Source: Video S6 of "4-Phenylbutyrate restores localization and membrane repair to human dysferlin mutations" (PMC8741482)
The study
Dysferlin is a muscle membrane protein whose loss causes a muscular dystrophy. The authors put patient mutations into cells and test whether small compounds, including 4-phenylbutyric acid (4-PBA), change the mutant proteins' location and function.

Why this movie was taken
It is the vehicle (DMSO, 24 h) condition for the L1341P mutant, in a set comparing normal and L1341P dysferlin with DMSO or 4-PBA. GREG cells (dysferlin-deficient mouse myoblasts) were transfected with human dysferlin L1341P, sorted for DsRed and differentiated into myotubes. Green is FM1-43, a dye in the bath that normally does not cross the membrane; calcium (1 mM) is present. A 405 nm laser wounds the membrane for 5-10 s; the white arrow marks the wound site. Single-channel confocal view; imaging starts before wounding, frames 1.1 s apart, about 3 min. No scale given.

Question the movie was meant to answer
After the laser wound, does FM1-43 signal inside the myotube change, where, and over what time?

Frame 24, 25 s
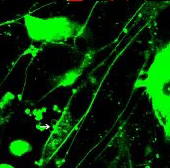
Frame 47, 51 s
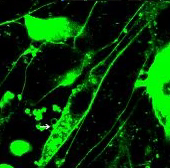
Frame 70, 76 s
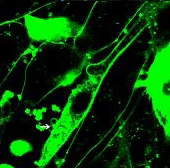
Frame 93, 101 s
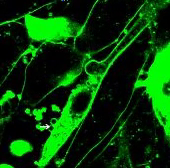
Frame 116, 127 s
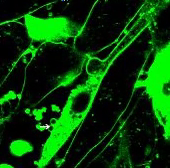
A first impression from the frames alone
The largest bulge forms far from the tear, about when or before dye loads that region. Seen: the sarcolemma beyond the nucleus rounds out from about 40-51 s, while FM1-43 has only begun to stain granules there. The bulge becomes far larger than the two rings at the wound, and its interior stays much darker than the adjacent cytoplasm. Known: membrane-bound FM1-43 spreads slowly, whereas calcium waves and pressure can travel faster. Inference: something other than the dye, such as calcium-activated calpain or contractility, or hydrostatic pressure, reached this site and freed membrane at a weak cortex. The site of greatest deformation would then be set by cortical weakness or cell geometry, not by distance from the hole. A dysferlin-deficient background might favour this, but one cell cannot show it.

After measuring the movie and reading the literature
Large membrane blister forms far from laser wound
In one wounded mutant muscle cell the largest membrane blister swelled on the far side of the nucleus, its edge creeping outward slightly before and growing mostly after the leaking dye reached it, but five other wounded cells showed no such blister and an unwounded neighbour in another movie made similar ones.

The tests that would decide the cause (a calcium or actin reporter, a z-stack, a no-laser field, many cells) cannot be run on these files. This is one cell, and the bulge was absent from the wounded cell in 0-of-5 other movies checked by eye.

A laser tears the lower left edge of a myotube carrying a poorly resealing dysferlin mutant, and dye floods the cell body. Beyond the nucleus, where the body narrows into a thin arm, the membrane swells into a rounded blister. It is real: one membrane line can be followed from rest to 13-15 pixels outward, drift is at most 0.6 pixel, and it becomes about three times wider than the rings at the wound (by eye). Its interior stays darker than the neighbouring clump, 37 against 233 at frame 80.

Timing is mixed. Dye enters at the wound by frame 11, brightens an organelle clump at the blister's base from 12 and the upper side of the nucleus from 21-27. The outline creeps outward from 17-26. By frame 30 that creep exceeds seven unwounded control membranes, yet its brightness is hardly above theirs; it stands clear only by frame 40. So a one-pixel creep came before detectable wound dye in that stretch. I first read the early brightening as wound dye, and the controls overturned that. The main growth, from about 45-50 to 120-140, follows dye's first arrival but precedes heavy loading beneath the bulge (half-maximum 78-117). Late staining does not track calcium or pressure, so none of this identifies a signal.

The link to the wound is weak. In the 4-PBA movie an unwounded neighbour carries one bleb from the first frames, and another rises 8-10 pixels and falls back. Rings also brighten on unwounded neighbours here. For the wound: nothing moved before it, and the bulge did not retract. A focus shift is less likely but not excluded, as a small neighbour shrinks throughout and one line sharpens.

The best account is ordinary bleb growth at a concave shoulder, perhaps encouraged by injury. Position by concavity is known in Dictyostelium; calpain-assisted blebbing after toxin injury is reviewed; a remote annexin response is reported in wounded human myotubes. Pressure, calpain and myosin are untested here.

Fig. 4A shows the blister unmarked; Figs 4B, S8, S9 and S10 plot dye only. What is left as new is a single example. Mapping bleb position against wound position in many cells, with unwounded and no-laser controls, would test it.

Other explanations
1. A signal or pressure change faster than dye reaches the site (first reader): ~0.25. For: creep precedes detectable wound dye at that outline and exceeds 7 of 7 unwounded lines. Against: dye reaches the adjacent clump by 12 and perinuclear points by 21-27; main growth is ~40 s after the wound; 0 of 5 repeats; no sensor. It overlaps the best account and does not separate calcium, calpain, myosin and pressure.
2. Spontaneous bleb or bath/light stress: ~0.3. For: mmc8 neighbour, rings here. Against: timing after wound, no retraction.
3. Focus change bringing a dome into plane: ~0.15. For: single plane; a small bright neighbour shrinks 153 to 67 px from before wounding; an unwounded line narrows 3.1 to 2.0 px. Against: outline trackable from frame 1; large neighbours keep area until late; controls barely move.
4. Another cell's membrane: ~0.05. It joins the wounded cell's outline.
Numbers overlap and do not sum to one.

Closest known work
Nearest opened: PMC5532237 (passages): Dictyostelium blebs nucleate preferentially at concave regions. Same: position by cell shape. Differs: unwounded migrating amoebae. PMC10050709 (passages): review; calpain disruption of cortex promotes blebs after pore-forming toxin. Same: injury blebbing. Differs: toxin, no remote site. PMC8877144 (passages): laser-damaged human myotubes, annexin A4 recruitment starts ~20 um away. Same: remote response in a wounded myotube. Differs: no bleb in passages returned. PMC11398502 (passages): laser and FM1-43 in HCT116 cells, scab and shed vesicles at the lesion. Differs: at the wound. PMC5964096 (opened): no relevant bleb passage. Not opened, abstract starts only: PMC3931818, PMC7817837 and PMC13083957 (calcium in expanding blebs), PMC3758302. Left as new: one example of a large remote bulge in one laser-wounded dysferlin-mutant myotube.

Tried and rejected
My first version took outline brightening at frames 16-25 as wound dye; unwounded controls brighten too, so that was withdrawn. On x=95, movement (17) precedes brightening (25), against my first reading. The x=92 and first opposite-side tracks jumped to other structures and were dropped; the opposite side was redone at another point. Control r3 slips by 2.1 px late (frame 160). Threshold bulge areas leak at higher thresholds, not used. 'Left ring' ROI showed little change (34 to 46), not claimed. Searches found no distant bleb after muscle laser wounding in titles or abstract starts; weak evidence.

